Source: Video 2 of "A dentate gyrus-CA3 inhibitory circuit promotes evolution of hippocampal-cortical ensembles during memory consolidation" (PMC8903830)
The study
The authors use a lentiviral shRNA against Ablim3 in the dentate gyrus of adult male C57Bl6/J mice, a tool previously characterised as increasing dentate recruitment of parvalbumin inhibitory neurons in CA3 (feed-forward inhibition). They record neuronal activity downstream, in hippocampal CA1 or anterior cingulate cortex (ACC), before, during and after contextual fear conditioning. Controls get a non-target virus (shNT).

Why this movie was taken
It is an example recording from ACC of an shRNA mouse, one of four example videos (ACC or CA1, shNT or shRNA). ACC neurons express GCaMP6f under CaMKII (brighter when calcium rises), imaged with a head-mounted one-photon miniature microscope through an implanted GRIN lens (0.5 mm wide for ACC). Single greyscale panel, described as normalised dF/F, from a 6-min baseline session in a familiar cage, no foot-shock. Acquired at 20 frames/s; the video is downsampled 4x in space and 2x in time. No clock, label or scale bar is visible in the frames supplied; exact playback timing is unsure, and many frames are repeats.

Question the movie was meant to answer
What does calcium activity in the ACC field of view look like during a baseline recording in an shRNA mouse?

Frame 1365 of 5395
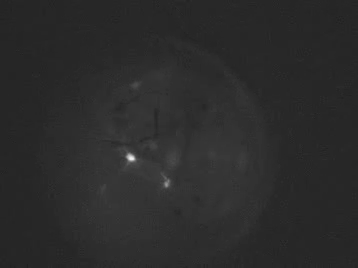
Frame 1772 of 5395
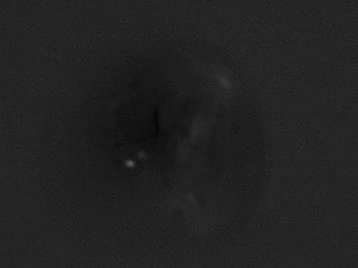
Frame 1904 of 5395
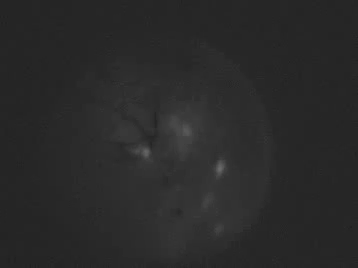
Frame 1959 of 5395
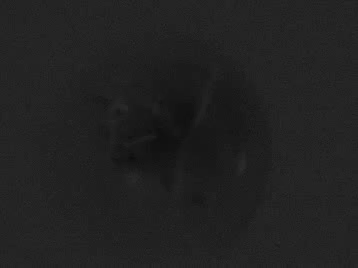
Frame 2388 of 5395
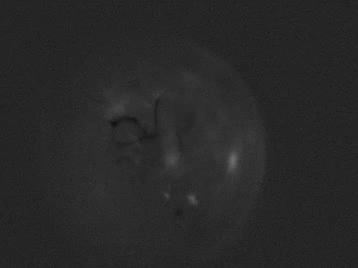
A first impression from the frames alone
A 'lull-firing soma' may be an end-on vessel that reverses contrast. In the contact sheets, a small dark spot sits at this place when tissue is brighter (771, 1387, 1541, 1904, 3235, 3983, 4005). At what looks like the same place, a small bright spot appears in dim tissue (2619, 3697, 3851, 4621, 4731, 4929). Its sign mostly matches the fine branches: both look bright in the dim frames, and both are dark at 3983 and 4005. At 3389 the tissue is dim, yet spot and branches are both dark, so tissue brightness alone does not set the sign. At 3235 the spot is dark while the branches look bright, so the match is imperfect. A penetrating vessel seen end-on, dark when full of blood and bright when it holds less, would fit (inference). A real cell beside or below such a vessel is the main alternative, favoured by the spot looking brighter than the area outside the lens at 4929. If it is a vessel, part of the notes' evidence for somatic firing in lulls is lost.

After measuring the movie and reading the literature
The flickering dark spot is a neuron
A spot that looks dark when the tissue is bright and bright when it is dim behaves like one nerve cell, not a blood vessel: it looks dark at rest because the movie appears to have been scaled to its own average, and in this recording the cell fires mostly while the rest of the field is dim.

The first reader suspected that a spot taken for a neuron firing in quiet periods might be a blood vessel seen end-on. The description holds; the vessel explanation does not. What cannot be tested here is listed first: no raw baseline image, labelled plasma, behaviour or focus readout is available, so mechanism and brain state stay open.

All 14 of 14 named frames have the stated sign, including both exceptions. Dark and bright spots are one object: the footprints are mirror images (r=-0.975) whose centres differ by a third of a pixel, a real but negligible offset. The trace is a flat floor with 33-34 sharp peaks that decay over about 1.6 s, slowish but within the range of other cells. Branch vessels instead toggle between plateaus, and the spot is raised in only 31% of frames when a branch is bright.

Why dark? The movie's mean is nearly blank, so each pixel seems to have been normalised to its own average. An intermittent cell must then rest below zero by what its transients add; 42 cells follow that rule. A dark spot means a silent cell.

Why does its sign follow the tissue? Because this one cell of 42 fires in lulls. Its correlation with field brightness is the lowest (-0.51), beyond all 5,000 phase-randomised fields after correction over cells. Its peaks split 24/8/2 across dim, middle and bright thirds, and it peaks in 8 of 11 dim bouts but 1 of 14 bright bouts. Others do the opposite: 20 of 42 favour bright by over three-fold.

Some measurements cut the other way. Three dim bouts are silent. Without surround subtraction the correlation vanishes (0.016), because the spot carries the shared background; in quiet frames that gain is 1.04, so subtraction is justified, and large unsubtracted rises still fall 32/6/3, though small ones, partly background, are 46/15/31. By slow-trace coupling to other cells it ranks second, not first. A focus change remains possible for the locking; stable footprint size and depth, and nine neighbours with no such locking, argue against it, but one vessel width comparison was uneven.

None of 200 cells in the other three movies is as strong; one in video 4 reaches -0.31. The paper's calcium figures do not show it. Negatively coupled neurons are known in rat motor cortex (PMC6450901). This is one further example of a known kind. Its practical use is a caution: in mean-normalised movies, a round dark spot can be a resting cell.

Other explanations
1. End-on vessel reversing contrast: about 3%. For: r with branch contrast 0.36, 0.25, 0.27, circular-shift p at most 0.023. Against: transient shape; branches toggle between plateaus; with the branch bright the spot exceeds 10 in only 31% of frames (5% when dark); partial r with the branch 0.23 after removing field brightness.
2. Cell beside or under a vessel, dark and bright being different objects: about 3%. For: the 0.35 px offset is statistically non-zero. Against: equal size, correlation -0.975. Some vessel contribution is possible but not needed.
3. Constant fluorescent debris with damped dF/F: under 1%. Predicts contrast proportional to background; in quiet frames spot gain is 1.04, contrast vs background only r=0.20 and of opposite sign.
4. Focus gating (real cell, optical locking): about 10%. Against: silent depth 6.25 in dim vs 6.58 in bright frames, areas 46 vs 48 px; active area 47 vs 51 px in and out of dim periods; none of nine neighbours within 60 px is lull-locked (r -0.08 to 0.19). For: resting depth is partly fixed by F0; one vessel width comparison was uneven (6 px in bright frames with bright branch, 4 px in the other three combinations). Not fully excluded.
5. Over-subtraction: under 2%. Quiet-frame gain 1.04 and large unsubtracted rises 32/6/3 argue against.

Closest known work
Nearest: PMC6450901 (opened). Rat motor cortex population coupling is mostly positive 'but for some neurons population coupling was negative (anticorrelated)', stable between recording halves (rho 0.80). Same: a minority of cells oppose their local population, stable across halves. Differs: spikes in rat motor cortex. What is left as new: one CaMKII-GCaMP cell in mouse ACC, and the size of its preference (24/8/2 peaks).
PMC5871355 (CNMF-E, opened): one-photon background mixes out-of-focus/neuropil signal, vessel haemodynamics and focus drift; surround subtraction estimates the cell signal. Same measurement problem, no such cell type.
PMC12119086 (opened): vessel area and in-vessel fluorescence track apparent GFP brightness of surrounding cells; supports haemodynamic vessel contrast, not these transients.
PMC8853659 (opened): pupil-linked effects in human MEG; not single cells.
PMC13171287 (abstract opening only): choristers and soloists across cortical states in macaque V1/V4.
PMC4449271 and PMC6525101 could not be opened; not used.

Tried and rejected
Proportional-contrast model for a static object: rejected. Placebo discs at eight places: contrast SD 0.5-1.5 against 10.2. Separate dark and bright objects: rejected. Vessel displacement: branch profile flips symmetrically about the same x. Vessel state as cause of lull-locking: partial r with field stays -0.43. A general lull-firing group: rejected; only 6 of 42 cells have more event frames in dim than bright thirds, only the target by more than 3-fold with at least 10 event frames (39 vs 4), while 20 of 42 favour bright by more than 3-fold. One run failed on a formatting error and was repeated. Limits: every 9th frame, so rise under 0.6 s unresolved; compressed 8-bit video; peaks (33-34) and increment-based event frames use different thresholds; the cell was singled out in this same movie, though tests are corrected over its 42 cells.

